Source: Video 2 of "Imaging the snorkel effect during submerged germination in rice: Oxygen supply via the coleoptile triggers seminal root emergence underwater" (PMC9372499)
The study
The authors germinate rice seeds (Oryza sativa cv. Nipponbare) under water and ask how oxygen in the air above the water relates to growth of the coleoptile (first elongating shoot tissue) and the seminal root. They use a flatbed scanner for growth and, separately, oxygen imaging.

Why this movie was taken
It tests a change of atmosphere during germination. Two compartments are shown side by side, two seeds in each, fixed to a clear wall in stagnant, deoxygenated nutrient solution with 0.1% agar, filled to about 10 mm above the seeds. Left: anoxic atmosphere (N2 gas) throughout. Right: anoxic, then switched to normoxic (air) at 93 h after imbibition; a magenta "Normoxic" label is present in the last frame. A line marks the water level. Plants were kept in the dark at 26°C. Images are greyscale, with no fluorescent marker or oxygen signal. Scans were taken every 20 min; the 56 frames run from 0 to 110 h on the printed clock, roughly 2 h per frame. Scale bar 10 mm.

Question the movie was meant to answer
Does changing the atmosphere above the water alter seedling growth, in which parts, and when?

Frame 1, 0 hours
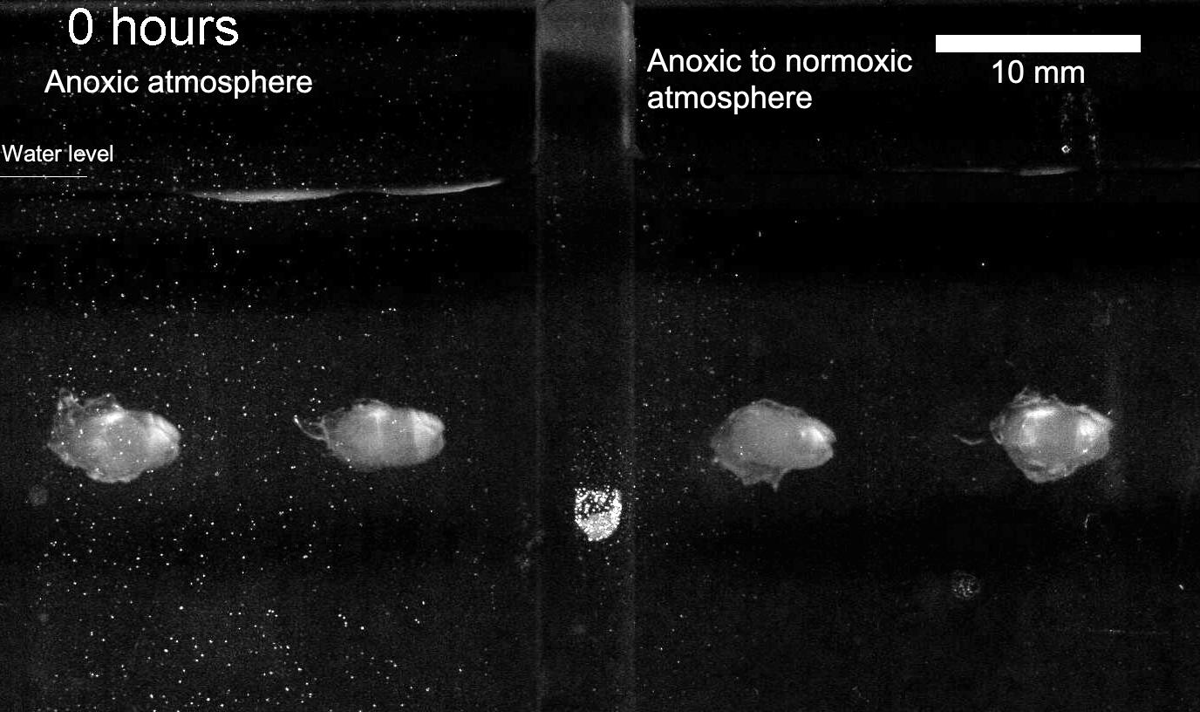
Each rice grain holds a small embryo set against a starchy endosperm. The coleoptile, a hollow sheath around the young leaves, and the seminal root both start inside that embryo, fed by sugars released from the starch. In other work, rice is unusual in that its embryo can mobilise starch without oxygen, using fermentation (pyruvate decarboxylase and alcohol dehydrogenase) for a meagre ATP supply. That supply goes mostly to coleoptile elongation, largely by cell expansion, while root and leaf growth stay suppressed. A coleoptile that reaches air can act as a snorkel, because oxygen diffuses about ten thousand times faster in gas than in water.

Here the stagnant, deoxygenated agar solution limits convective oxygen supply, so the gas above the water becomes the variable. Both compartments begin under N2, making the left pair the control for the right pair's later switch to air. What matters is whether shoot and root respond together, and whether a response needs the tip to reach the surface.

At 0 h all four embryos are still enclosed: no coleoptile or root projects from any grain, and about 10 mm of water lies above them. The ragged fringes and thin threads around the grains are probably mounting material or seed-coat remnants, not organs.

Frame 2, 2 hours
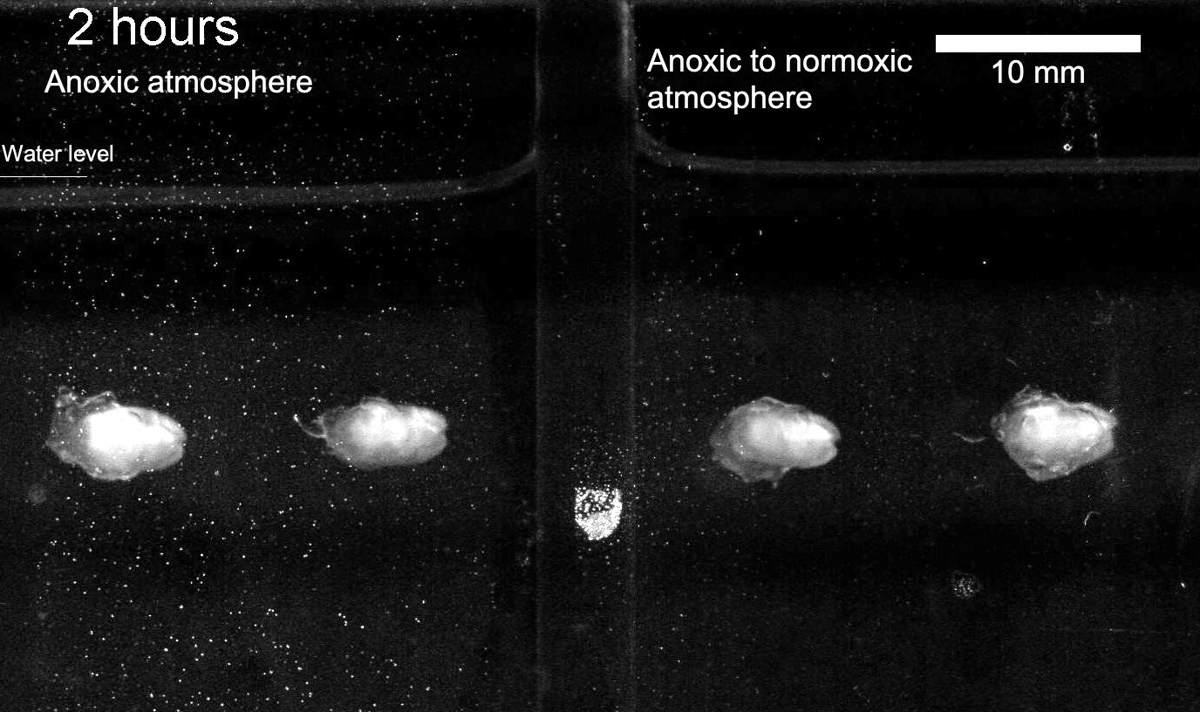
The grains are probably imbibing, the first and largely physical stage of germination. Dry starch and protein draw water in down a steep water-potential gradient, which needs neither oxygen nor ATP. In all four grains the endosperm turns whiter and more opaque, and the free end lies about 0.2–0.3 mm further out while the mounted end barely moves. That fits slight swelling, although a small shift of the grain could look the same. Soaked rice typically turns chalky as water enters and fine cracks open in the starchy tissue, which then scatters more light. Some of the brightening may be optical, because the liquid surface also looks different between these scans.

Neither a coleoptile nor a root has emerged, and the two compartments behave alike, as expected while both are under N2. Rehydration probably restarts embryo metabolism at about this stage, but nothing here shows that directly, and starch breakdown and cell expansion usually become apparent later.

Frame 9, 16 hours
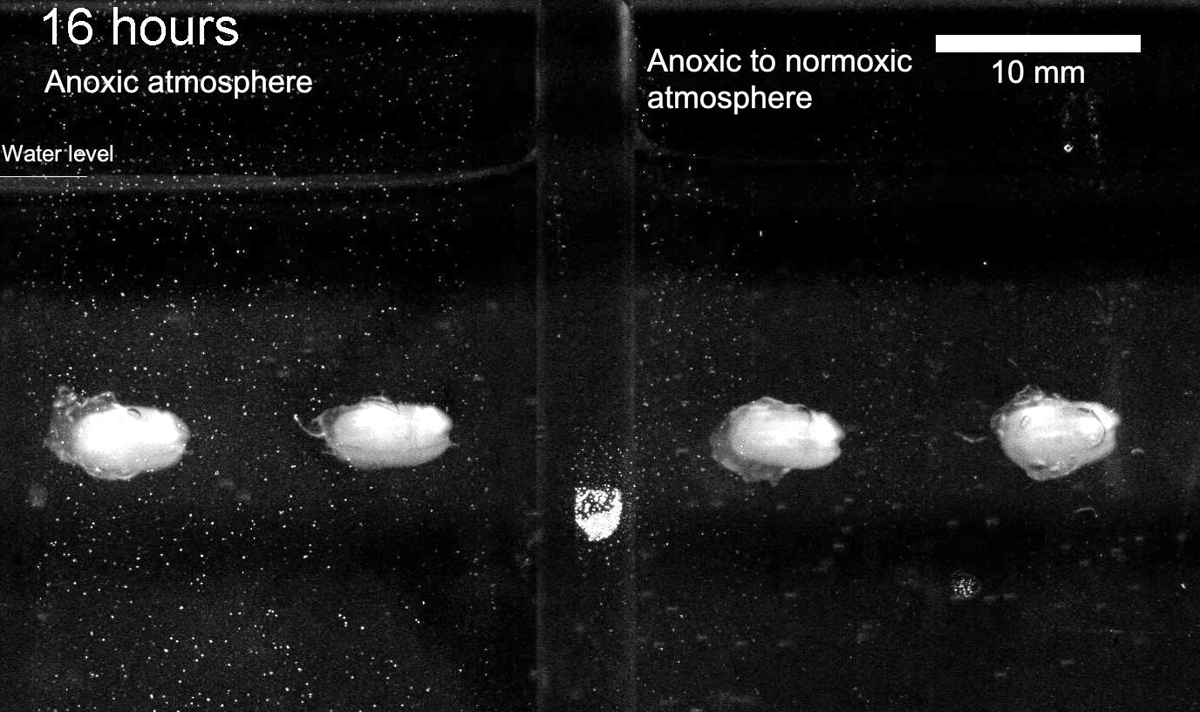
All four grains are still hydrating, now slowly, and probably passing from rapid water uptake into the lag phase, when metabolism restarts before growth shows. The endosperm whitens gradually, most clearly in the two grains that were greyer at 2 h. Each grain's free end extends only about another 0.2 mm over 14 h, with little further change in the last few hours, which fits imbibition levelling off as the tissue approaches water balance.

No coleoptile or root has broken through in either compartment. That cannot yet be blamed on anoxia, since rice at this temperature often shows no emergence at 16 h even in air. In other work, anoxic rice embryos use this period to build fermentation enzymes, and sugar starvation acts through the kinases CIPK15 and SnRK1A to induce the α-amylase RAmy3D, which releases sugar from starch. None of that is visible here. The two pairs still match, as they should under the same N2 atmosphere.

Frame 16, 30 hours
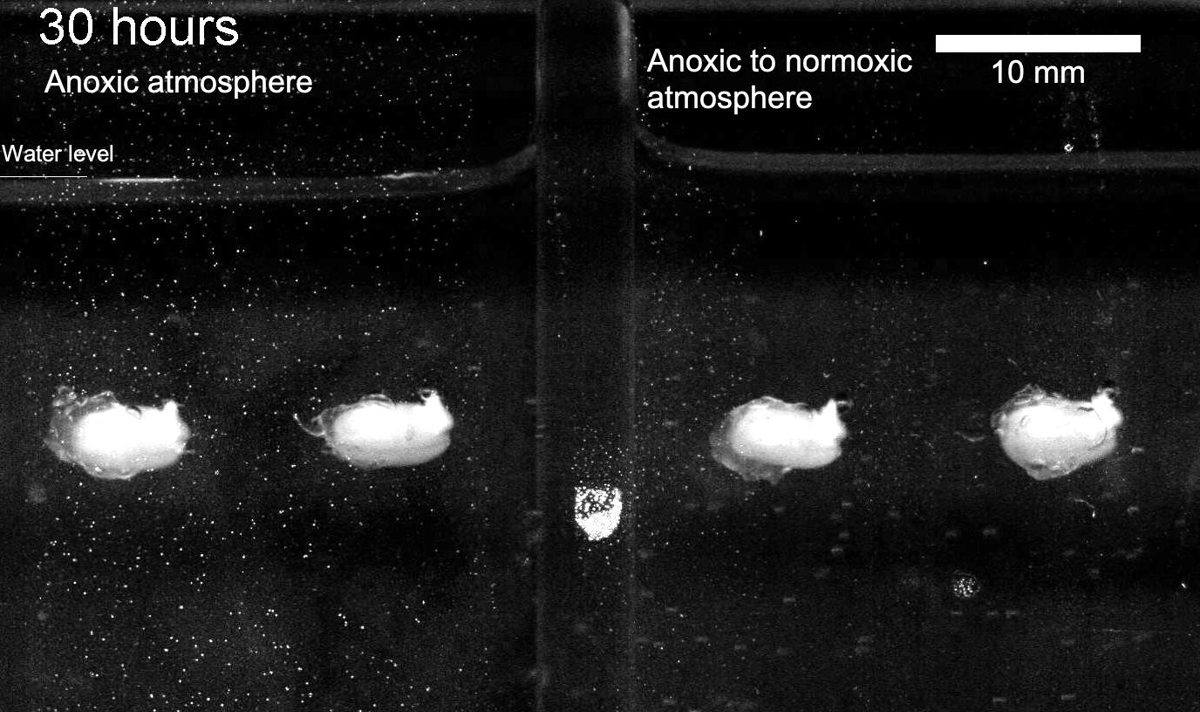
The embryos have moved from hydration into growth: in all four grains a blunt white point breaks out at the embryo end and stands roughly 0.5–0.8 mm proud by 30 h. It is most likely the coleoptile, since it points up toward the surface. A second, rounder swelling remains at the outer end of the embryo and does not lengthen into a root; its place suggests the coleorhiza, the sheath around the root, but that is a guess from position. The first bulges show at about 18–20 h in both right grains and in one left grain, and the other left grain follows at about 22–24 h. The timing therefore differs between seeds, not between compartments, which fits both pairs still being under N2.

Emergence does not require oxygen in the gas above, although traces left in the grain or solution cannot be excluded. Cells already present in the coleoptile are probably taking up water and stretching as their walls loosen, powered by fermented sugar; in other work, expansins such as EXPA7 and EXPA12 are induced in anoxic coleoptiles [PMC7465159]. The upward direction could reflect gravitropism or simply how the embryos were mounted.

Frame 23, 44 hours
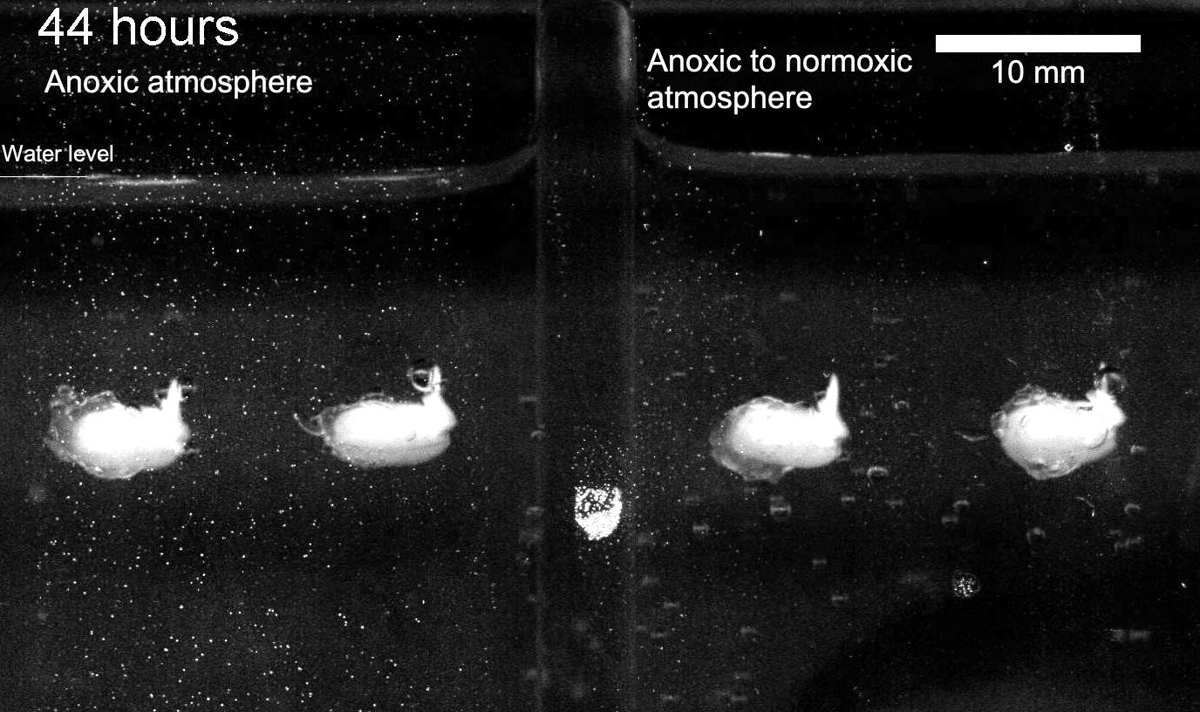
The coleoptiles are elongating without any contact with air. In the three grains with a clear view, the white point becomes a narrow, tapered spike that gains roughly 1–1.3 mm in 14 h, just under 0.1 mm per hour. The fourth also extends upward, but a bubble hides its tip. This shape strengthens the reading of these organs as coleoptiles. They lengthen much more than they widen, as expected if cell walls yield mainly along the organ's axis while turgor drives water uptake.

No seminal root is visible, so growth under N2 is going to the shoot, probably because fermentation yields too little ATP to support root growth as well. The tips remain about 9–10 mm below the surface, too deep to act as snorkels, and the two pairs differ no more than individual grains do.

Bubbles enlarge beside two coleoptiles. Fermentation releases CO2 and may contribute, but bubbles also grow away from the grains, so gas leaving solution is at least as likely.

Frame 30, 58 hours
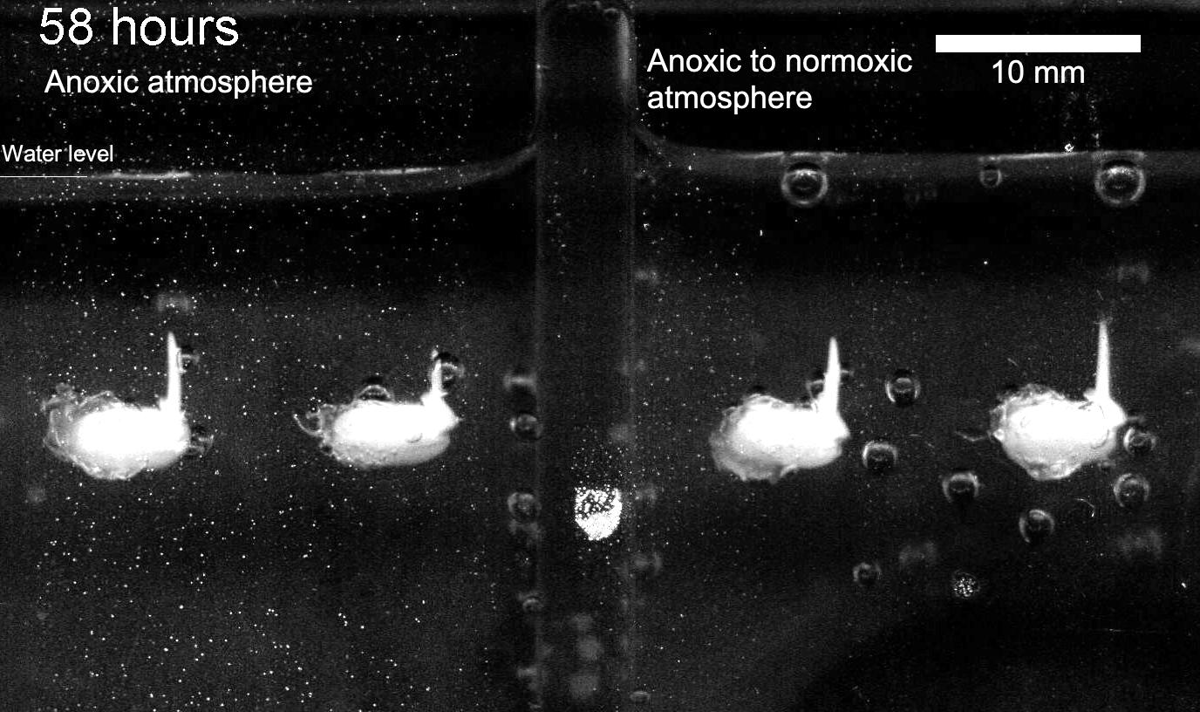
The coleoptiles keep elongating under N2, and most are now speeding up. Over these 14 h the more advanced left seedling and both right ones gain roughly 2 mm each, about 0.13–0.16 mm per hour, becoming slender spikes nearly 4 mm long. The other left coleoptile gains under 1 mm. Since its neighbour shares the same solution, this lag probably reflects seed vigour or local conditions rather than atmosphere.

Faster extension probably means that more cells are expanding and that starch breakdown now supplies sugar for fermentation and osmotic water uptake. Cell length and metabolism are not visible here. No seminal root has emerged, so growth remains confined to the shoot, and tips still 7.5–9 mm deep rule out snorkelling.

Large bubbles beside both right coleoptiles disappear between 56 and 58 h, and similar ones appear at the surface above them, consistent with buoyant release. Their departure exposes the fourth coleoptile. Similar bubbles still grow away from the grains, which favours gas leaving solution over a mainly seedling source.

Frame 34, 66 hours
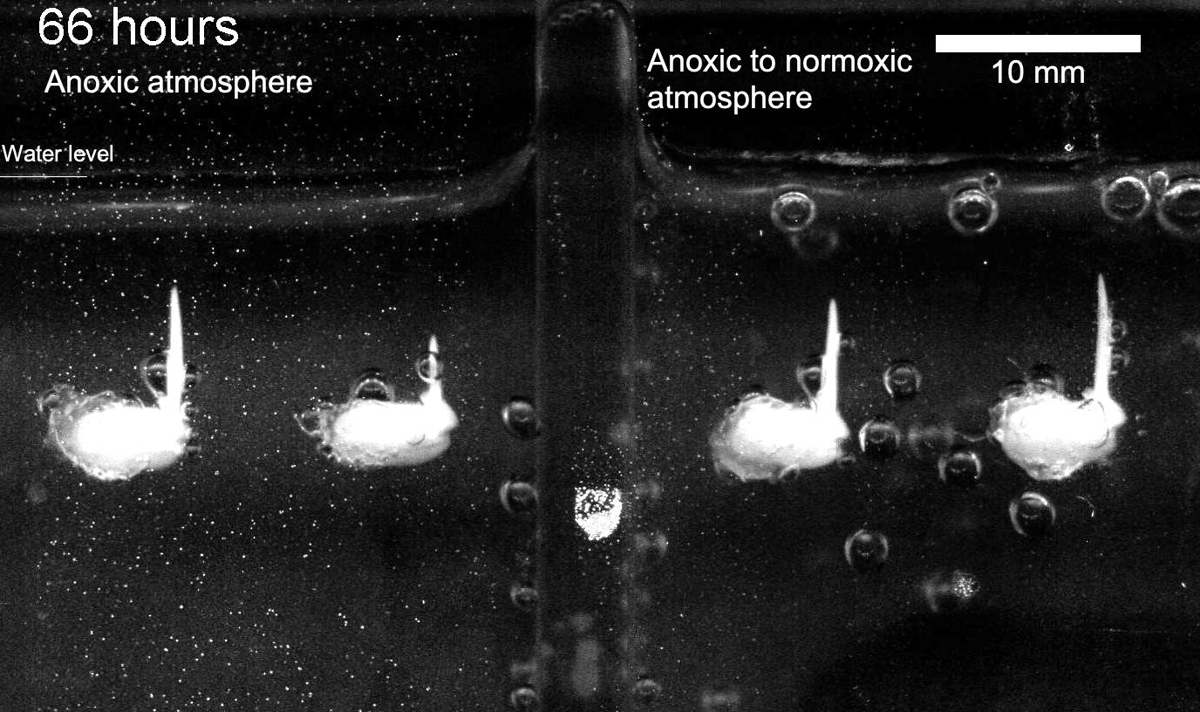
The coleoptiles are accelerating while still submerged under N2. The leading left seedling and both right ones gain about 1.9–2.4 mm in 8 h, or 0.24–0.29 mm per hour, nearly double their previous rate. The lagging left coleoptile gains only about 0.6 mm, so the spread within one compartment still exceeds any difference between compartments.

Acceleration without air suggests that low-oxygen metabolism is not holding growth at a fixed slow pace. Probably more cells have entered expansion as starch-derived sugar reaches the shoot, supplying both fermentation and the solutes that keep turgor up. The spikes lengthen with little widening, which fits axial wall yielding. No seminal root has emerged.

The meniscus and the bubbles resting under it sit 1–1.5 mm lower from 64 h, so the surface may have dropped. Even measured from there, the leading tips remain roughly 4 mm deep, so snorkelling cannot explain the acceleration. This fast anoxic growth is the baseline for judging the later switch to air.

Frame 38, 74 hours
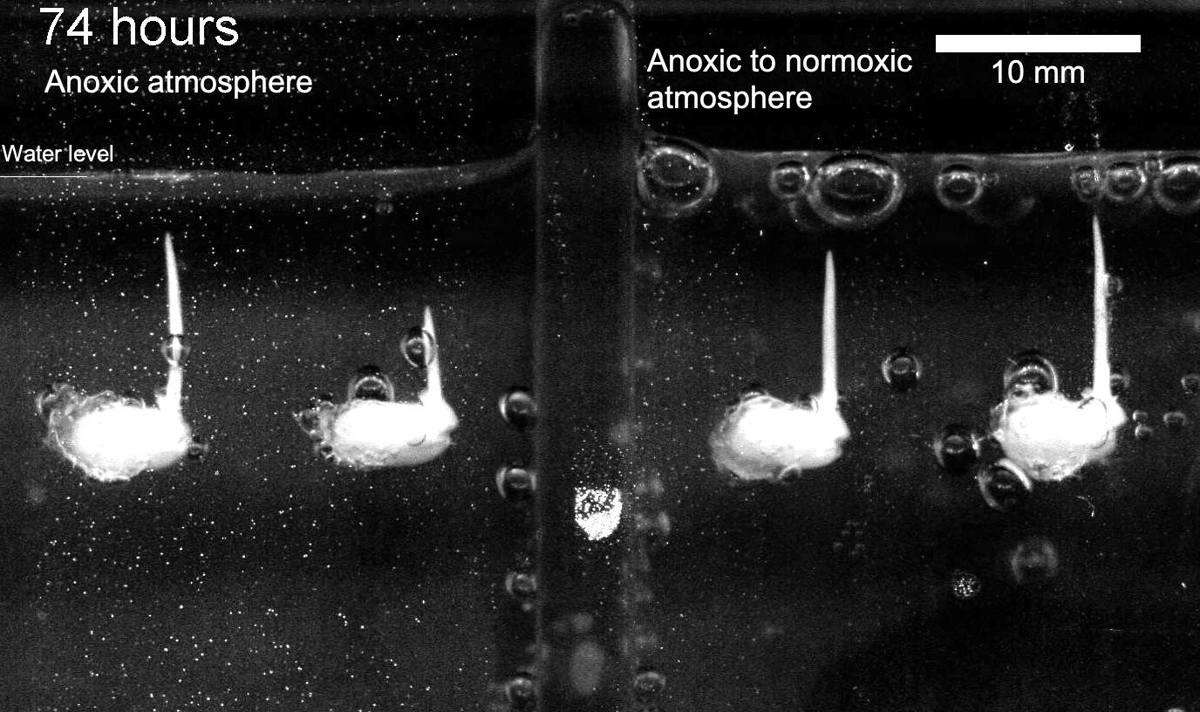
The coleoptiles are elongating faster still under N2, and the lagging one has joined in. The leading left seedling and both right ones gain about 2.5–2.9 mm in 8 h (0.31–0.36 mm per hour), while the slow left coleoptile adds about 1.5 mm, more than doubling its earlier rate. Its late acceleration supports delayed development rather than a separate anoxic block. The embryo ends stay blunt, with no seminal root, so growth remains confined to the shoot.

The tallest coleoptile in each compartment changes its lean between scans, the right one leaning outward and then back. This could be circumnutation, in which expansion shifts around the organ and which dark-grown rice coleoptiles show in other work. Bubbles pushing on them could look similar, and 2 h sampling is too coarse to decide.

The surface returns to the marked line by about 70 h, so the earlier drop was temporary. Leading tips are still roughly 3 mm deep, and the gas above is N2 anyway.

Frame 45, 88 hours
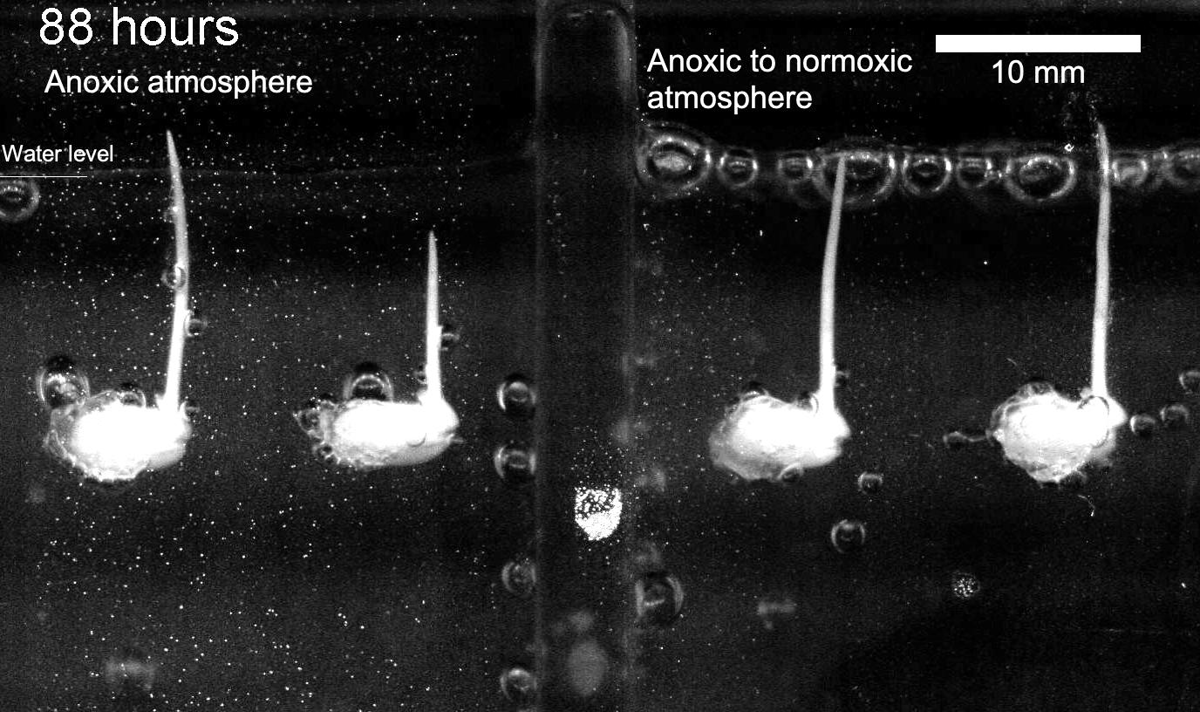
The coleoptiles reach the surface under N2, which separates touching the gas from receiving oxygen. The leading left tip emerges at about 82–84 h and stands roughly 2 mm clear by 88 h. One right tip breaks through by about 86 h, while its neighbour reaches surface level among bubbles. Only the slow left seedling stays well submerged, about 3 mm deep.

Emergence brings no visible response: the leading left coleoptile grows about 0.35 mm per hour before and after, the right pair keeps a similar pace, and no seminal root appears. A snorkel opening into N2 has no oxygen to carry down, so elongation is probably still fermentation-driven. The thin thread on one right grain lies opposite the embryo and does not lengthen, so it is not a root.

Several coleoptiles reverse their lean, some without large bubbles near the tip, which favours circumnutation. The right pair is now well placed for the 93 h switch to air.

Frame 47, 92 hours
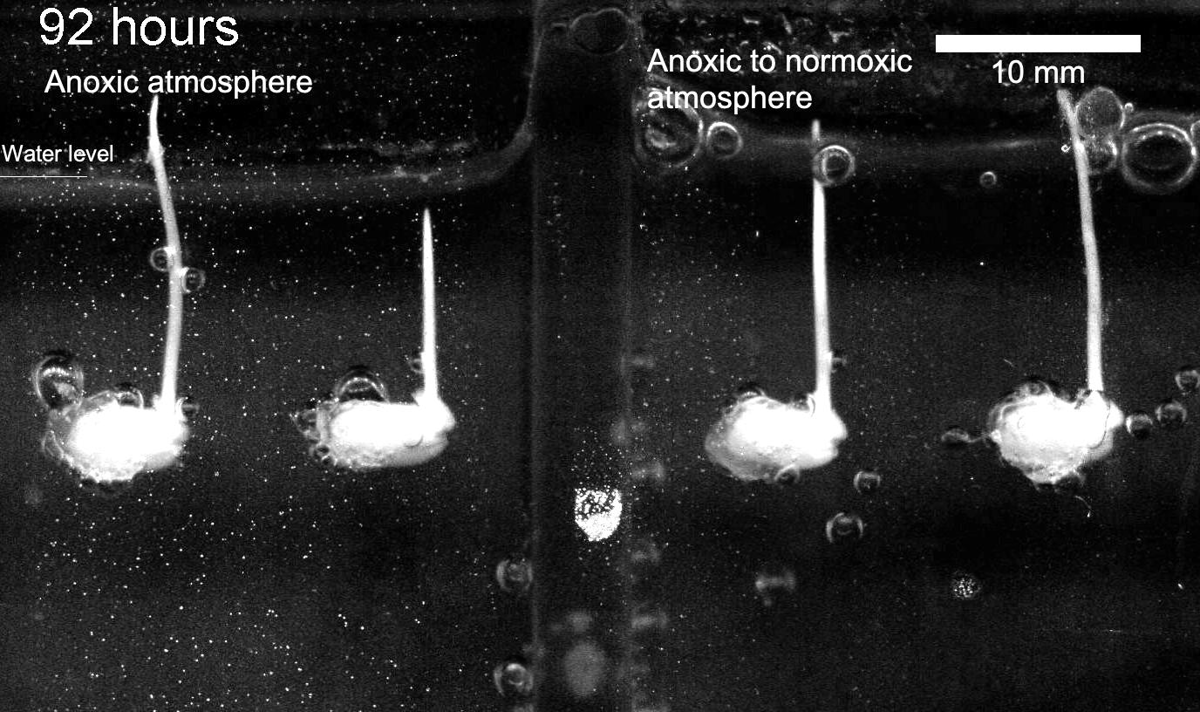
The coleoptiles are still elongating on anoxic metabolism, and this is the last baseline before the 93 h switch. The leading left shoot and both right ones gain about 1.5–1.7 mm in 4 h (roughly 0.4 mm per hour), and the slow left one about 1.1 mm. Contact with N2 gas has therefore neither slowed nor clearly boosted growth: the left leader stands nearly 4 mm clear, and both right tips are now in the gas, while the slow left tip is about 1.5 mm under water.

The embryo ends keep their blunt outline and show no seminal root, so growth is still confined to the shoot, probably because fermentation cannot support the root as well. The right shoots are now potential air channels, though the movie cannot show whether their internal gas spaces are continuous.

Between 90 and 92 h the surface bubbles rearrange and the meniscus shifts in both compartments, perhaps from handling or gas flow. Growth shows no matching treatment-specific change.

